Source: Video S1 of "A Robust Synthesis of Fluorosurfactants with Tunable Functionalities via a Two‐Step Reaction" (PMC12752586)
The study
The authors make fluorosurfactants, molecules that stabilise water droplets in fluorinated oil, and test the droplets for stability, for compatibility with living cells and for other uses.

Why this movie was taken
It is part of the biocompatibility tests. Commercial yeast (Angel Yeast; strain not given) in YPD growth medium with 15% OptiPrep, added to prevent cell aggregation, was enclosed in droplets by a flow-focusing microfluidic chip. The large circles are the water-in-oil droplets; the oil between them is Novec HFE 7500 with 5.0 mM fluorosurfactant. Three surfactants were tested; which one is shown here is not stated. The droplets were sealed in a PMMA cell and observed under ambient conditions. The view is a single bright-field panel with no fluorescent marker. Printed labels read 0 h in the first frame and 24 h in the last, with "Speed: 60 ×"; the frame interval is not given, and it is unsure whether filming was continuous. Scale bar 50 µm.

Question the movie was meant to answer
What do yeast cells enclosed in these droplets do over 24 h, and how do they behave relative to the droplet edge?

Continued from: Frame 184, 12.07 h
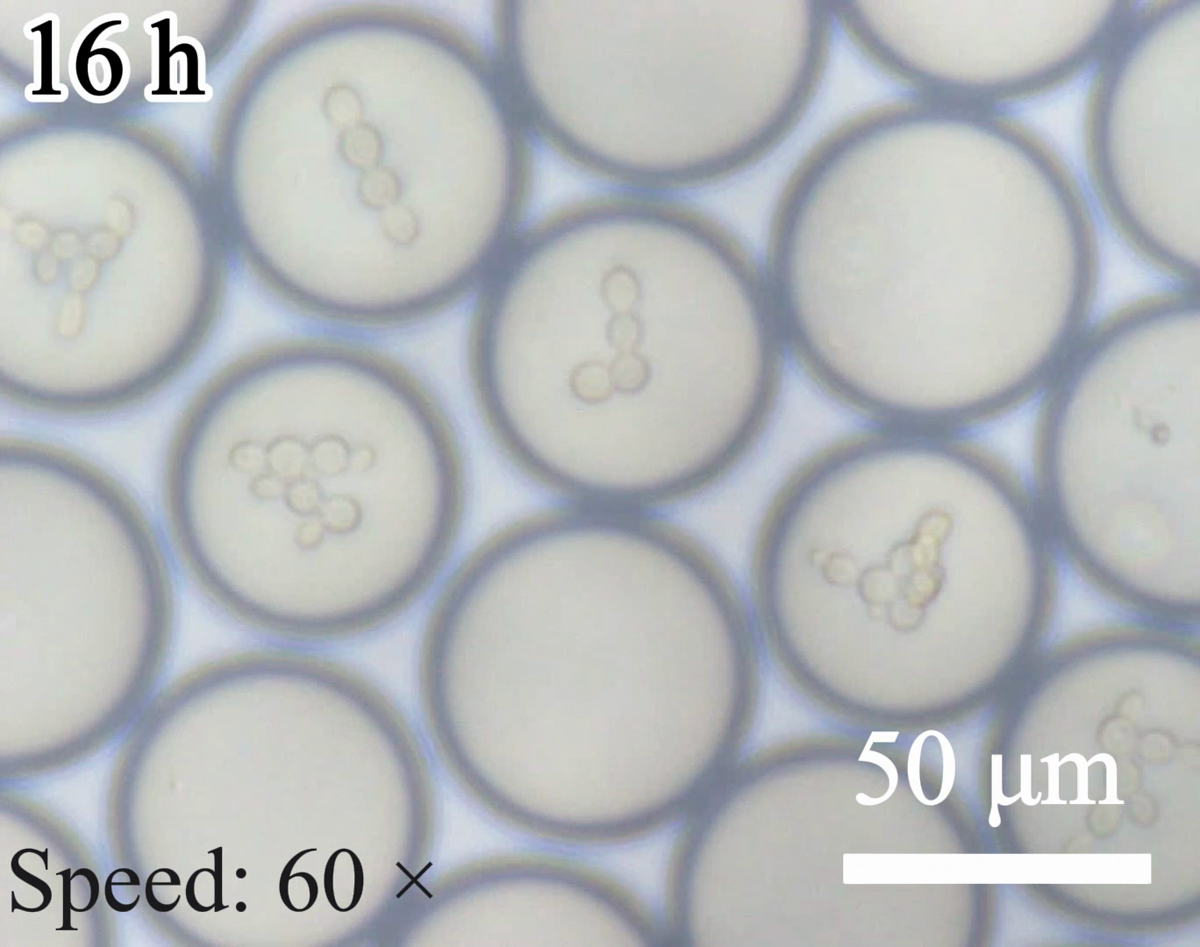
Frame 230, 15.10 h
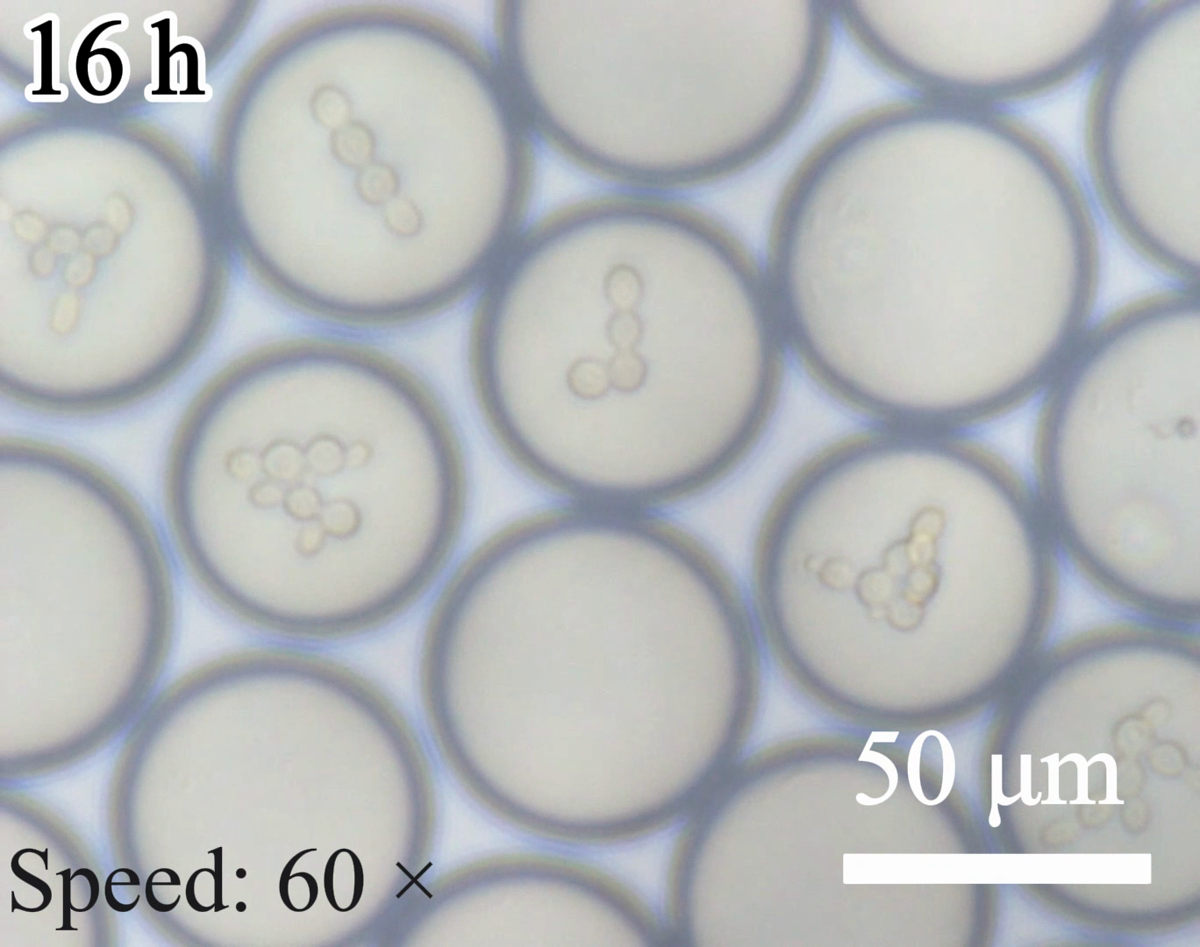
The yeast now move mostly as joined clusters, and they move much less than the single cells did at 4 h. The clock still reads 16 h, and no new bud or measurable droplet shrinkage appears, as expected in another short clip. The upper four-cell chain turns about 8° while keeping its length near 22 µm, and the lower-right cluster turns about 12° as a unit. The central four-cell chain swings about 12–14° and then back almost to its start with its bent shape kept. This supports incomplete mother–daughter separation. The left cluster descends from at least two separate founders, so it may be two families touching rather than one colony.

Rotational diffusion falls roughly with the cube of size, so a 20 µm cluster should tumble tens of times more slowly than one cell. The small dark body still wanders about 4–5 µm, so the medium in its droplet at least remains fluid. Size or settling onto the curved droplet floor therefore probably explains the sluggishness. The central chain's swing shows that it is not rigidly stuck. The left cluster only wobbles by a few degrees, so adhesion to the interface below or above it cannot be excluded.

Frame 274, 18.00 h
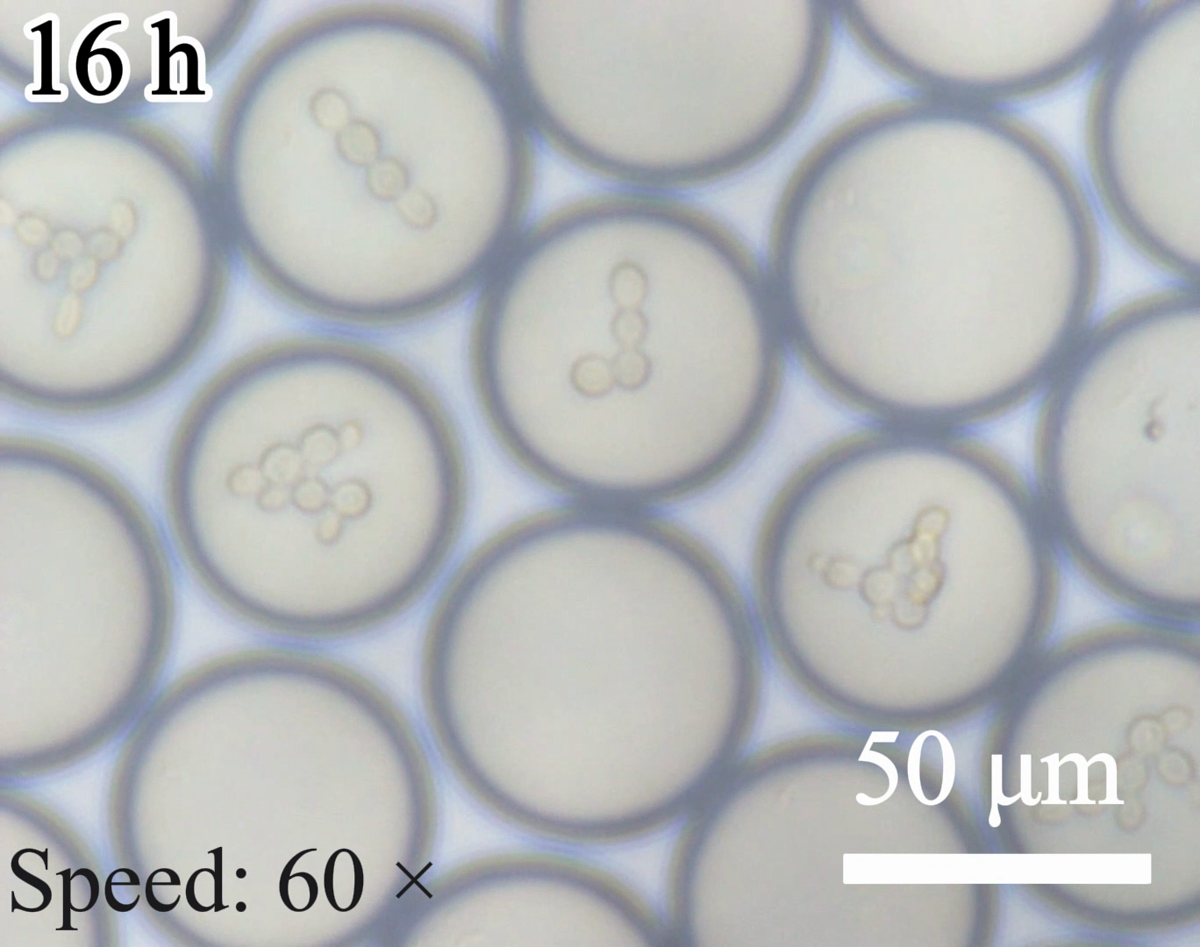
The yeast families are still turning passively as joined units under the unchanged 16 h clock, with no new bud or separation. The left cluster barely moved in the last clip but now turns about 15–18°, mostly in the second half. Its upper and lower rows turn by similar amounts and its terminal buds keep their places. The two founder families therefore now move almost as one body, whether through sticking walls, interlocked branches or close contact.

This weakens my concern that the left cluster was pinned to the interface. The upper chain also turns about 8° in the same direction at a steady length near 22 µm, while the lower-right cluster turns about 12° the opposite way. Opposite turns argue against stage rotation or one shared flow, and fit Brownian motion or local drift. The tiny dark body reorients nearly 90°, consistent with faster tumbling of smaller objects. The central chain rocks by only about 7° and ends where it began, less than its swing in the last clip, so its quiet here need not mean attachment.

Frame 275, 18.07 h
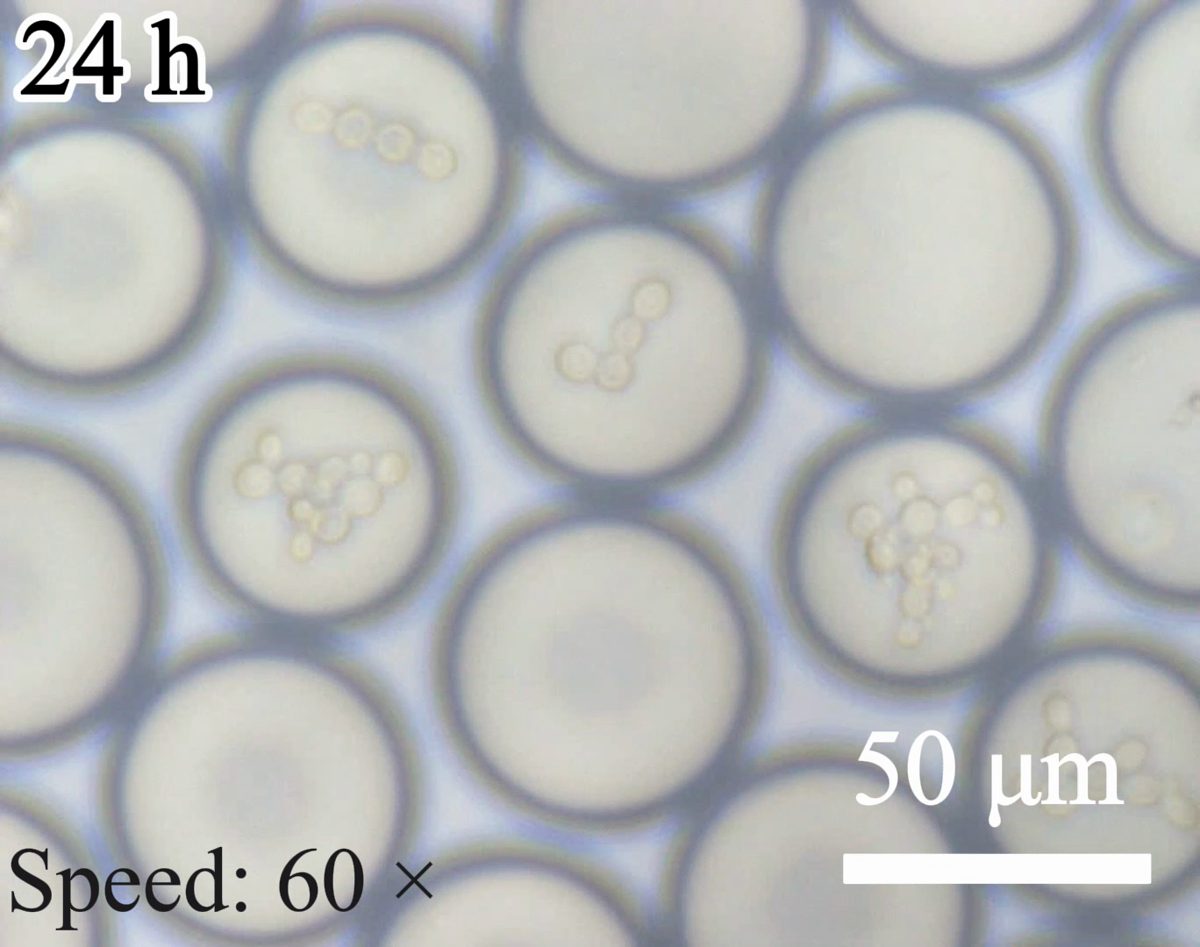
The yeast have split into families that kept growing and families that stalled during the unseen 8 h to the printed 24 h. The lower central family rises from roughly ten to about fifteen visible cells and buds, and the left family from about eight to ten or eleven, but the upper and central families stay at four. Growth has therefore slowed. Ordinary saturated YPD cultures would hold only about 10–20 cells in this volume, so the larger families may be nearing their sugar limit. The four-cell families have made too few cells to reach that limit by growth alone, so weaker founders or local stress are possible, though unproven.

Occupied droplets narrow another 7–8.5%, 20–23% of volume if spherical, while empty ones narrow by only 1–2%. The stalled families' droplets shrink as much as the others, so those cells are probably still metabolising. Because empty neighbours also lose a little rather than swell, water is leaving this group of droplets overall, perhaps by slow evaporation, with cell activity deciding which lose most.

The central family has turned about 30° and the upper chain about 55°, both with their shapes kept, so neither is rigidly attached. The far-left family is now mostly out of view. No visible cell crosses an interface.

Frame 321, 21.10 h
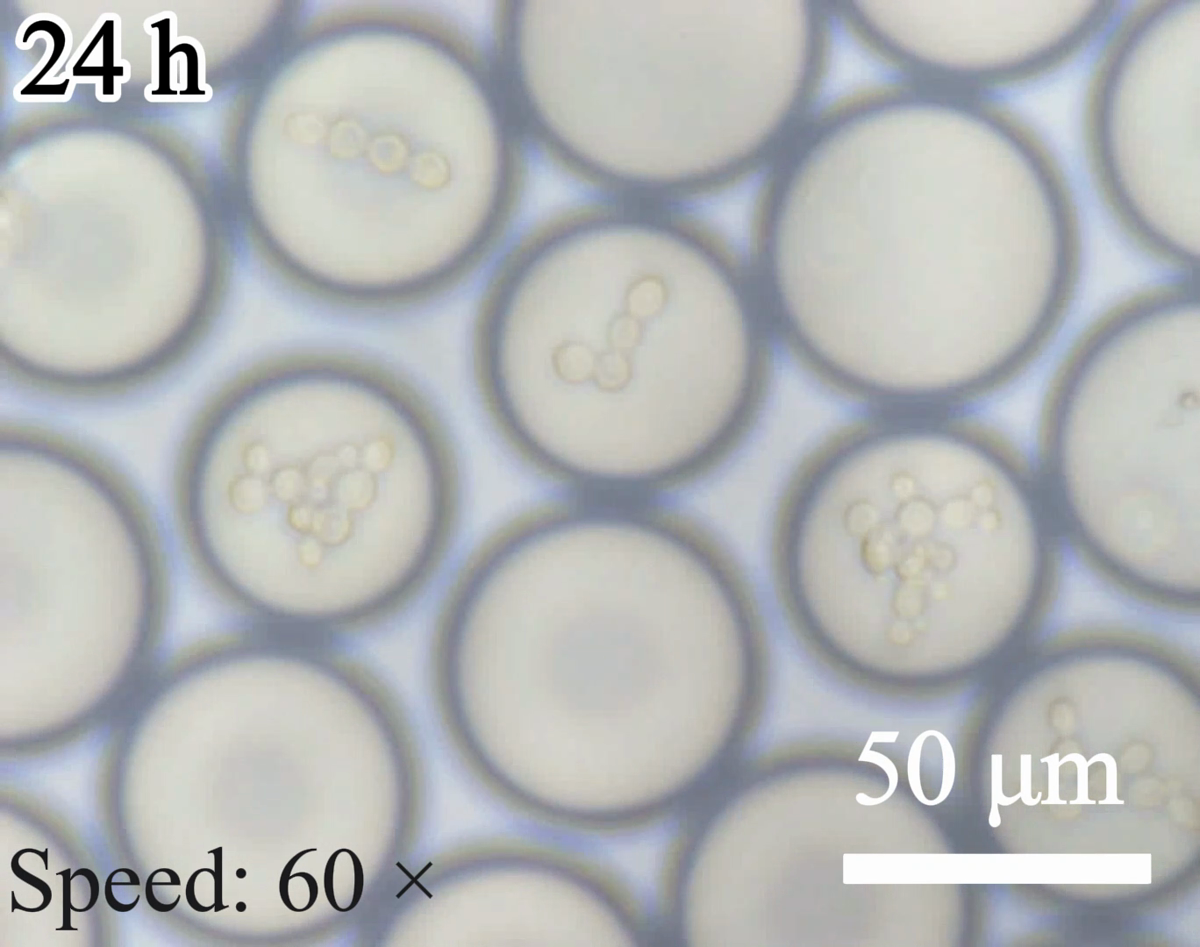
The yeast families are still drifting and turning as joined units, with no clear new bud, daughter separation or droplet shrinkage under the unchanged 24 h clock. This short clip cannot show whether growth has stopped, and passive motion says nothing about viability.

The left cluster turns gradually by about 11° with its branches keeping their spacing, so its two founder families still move as one body. The upper chain slides about 2 µm without turning. Its outermost cell on one side blurs, suggesting that the chain has tilted in depth. The lower central family turns only about 3°. The central chain rocks about 10° one way and then back past its start, while its position shifts less than 1 µm, so it is free to turn in place.

I earlier leaned too heavily on turning as evidence against attachment: a surfactant-coated liquid interface is usually fluid, so cells resting on or adsorbed to it could still slide and rotate. What the clip does show is that the families remain inside intact droplets and do not collect along the visible rim.

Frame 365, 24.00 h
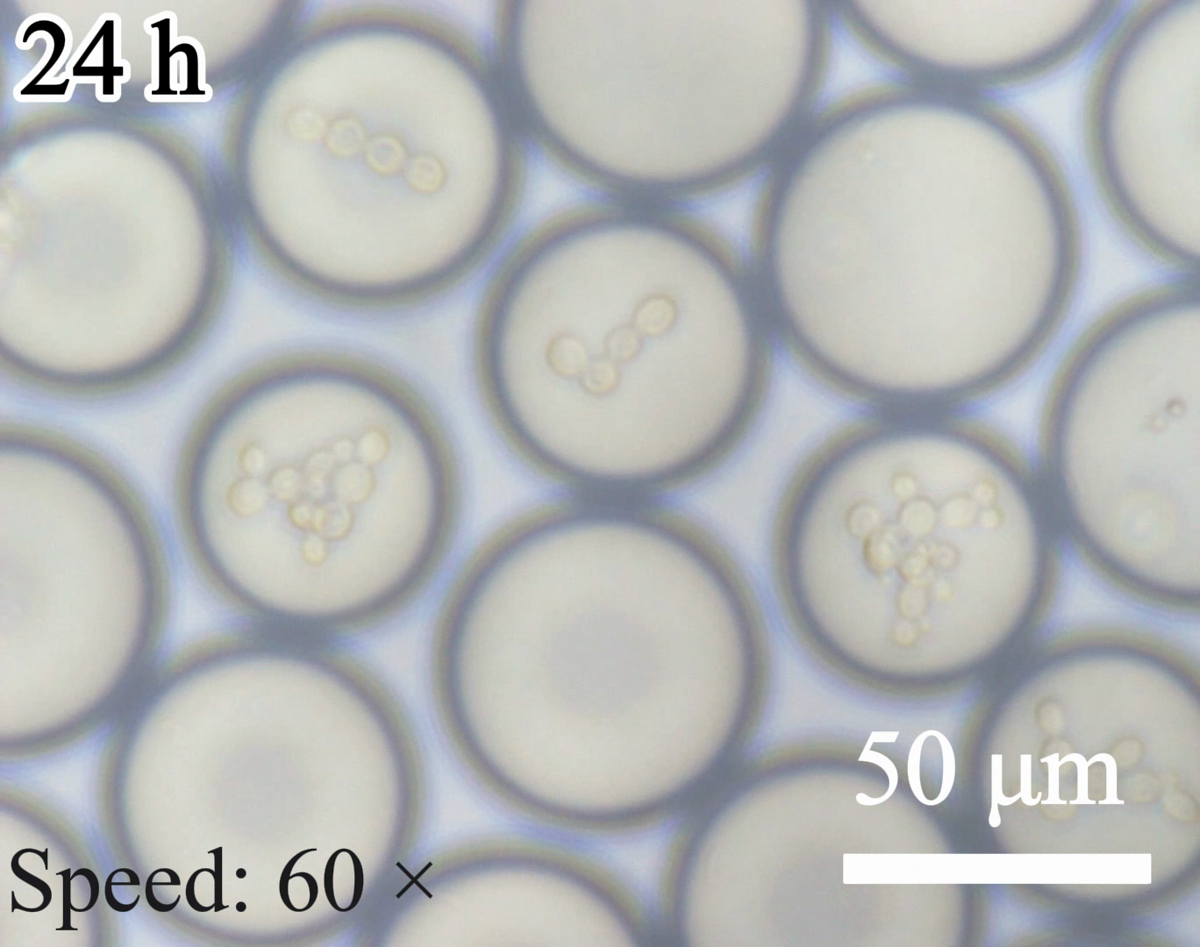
The central four-cell family turns as a unit again, by about 17° and mostly late in the clip. All three links between its cells rotate by about the same amount and its span stays near 16 µm, so its bent shape is held by mother–daughter attachments, probably undigested septa. The family is not rigidly pinned, though it could still be sliding on a fluid interface.

The other families turn only a few degrees or drift, with no clear new bud or droplet shrinkage under the unchanged 24 h clock. The small dark body in the right-edge droplet shows its two parts, a dark granule and a fainter one about 4 µm away. It had a fainter second part at 0 h too, so this is not division, and 24 h without growth fits debris or a dead cell.

Over 24 h, founders budded and formed families inside intact droplets, without visibly crossing or gathering at the rim. The surfactant thus permits growth, but without an unencapsulated control the uneven, slowing proliferation cannot be assigned to it, to nutrients or to founder differences.

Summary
Each surfactant-coated droplet is a small closed culture: founder yeast take up a fixed sugar stock, grow and bud, while gases probably pass through the oil. By the printed clock, founders at 0 h are one or two rounded cells that tumble passively. During the 0 h and 4 h clips the single cells drift from near the rim toward their droplet centres, probably sinking along the curved floor. By 4 h several carry buds. By 16 h founders have become families of four to about ten cells and buds, roughly two doublings, slower than the 3.5–4 h per doubling reported in larger droplets in the same oil [PMC11356446]. Daughters stay joined in chains and branches, probably by undigested septa, and the families turn as units. By 24 h growth has slowed: one family reaches about fifteen, another adds two or three, and two remain at four. Occupied droplets lose 14–18% of their diameter overall, about 37–45% of their volume if spherical, while empty neighbours lose 2–3% of diameter and none swells. Yeast consuming sugar probably lower their droplet's osmolarity, so water leaves. Growth fell in the unfilmed gaps; the clips show only motion.

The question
The yeast survive encapsulation, bud and form attached families. The families stay inside intact droplets without visibly crossing or collecting at the rim; the founder nearest the rim at 0 h moves away from it. The movie answers this partly. Proliferation is clear when frames 0.00, 6.07, 12.07 and 18.07 h are compared (printed 0, 4, 16 and 24 h). Turning in the 16 h and 24 h clips argues against rigid pinning, but the view is a projection: cells over the droplet centre could rest on, or slide along, the fluid interface below or above. Viability at 24 h was not tested. With no unencapsulated control or surfactant comparison, normal growth cannot be separated from mild inhibition.

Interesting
1. Shrinkage follows cell number at first and then stops doing so. By 16 h four-cell droplets lose about 17–22% of volume and larger families 27–31%; from 16 to 24 h all lose 20–23%. The stalled cells may keep fermenting without building biomass. Water crosses fluorinated oil to balance osmotic differences [PMC4735829], but the empty neighbours did not swell, so evaporation or loss beyond the view must contribute. The shrinkage is clear, its cause only probable. Test: measure single-droplet glucose, vary sugar, add a non-metabolisable osmolyte, and include killed cells.

2. Two single founders stop at four cells while neighbours continue. Founder age, damage, nutrient loss or rising solute concentration could explain this. Confidence is moderate that they stalled, since hidden buds are possible, and low on cause. Test: film continuously with a viability dye, many droplets and matched bulk cultures.

3. Daughters stay attached, and one founder makes an unbranched chain. This could reflect weak septum digestion with budding away from the birth end, a response to confinement or a strain trait: in some natural haploid yeast, Amn1 lowers Ace2 and leaves the septum undigested [PMC6181423]. Confidence in attachment is fairly high, in mechanism low. Test: stain chitin scars, add chitinase and compare unconfined cells.

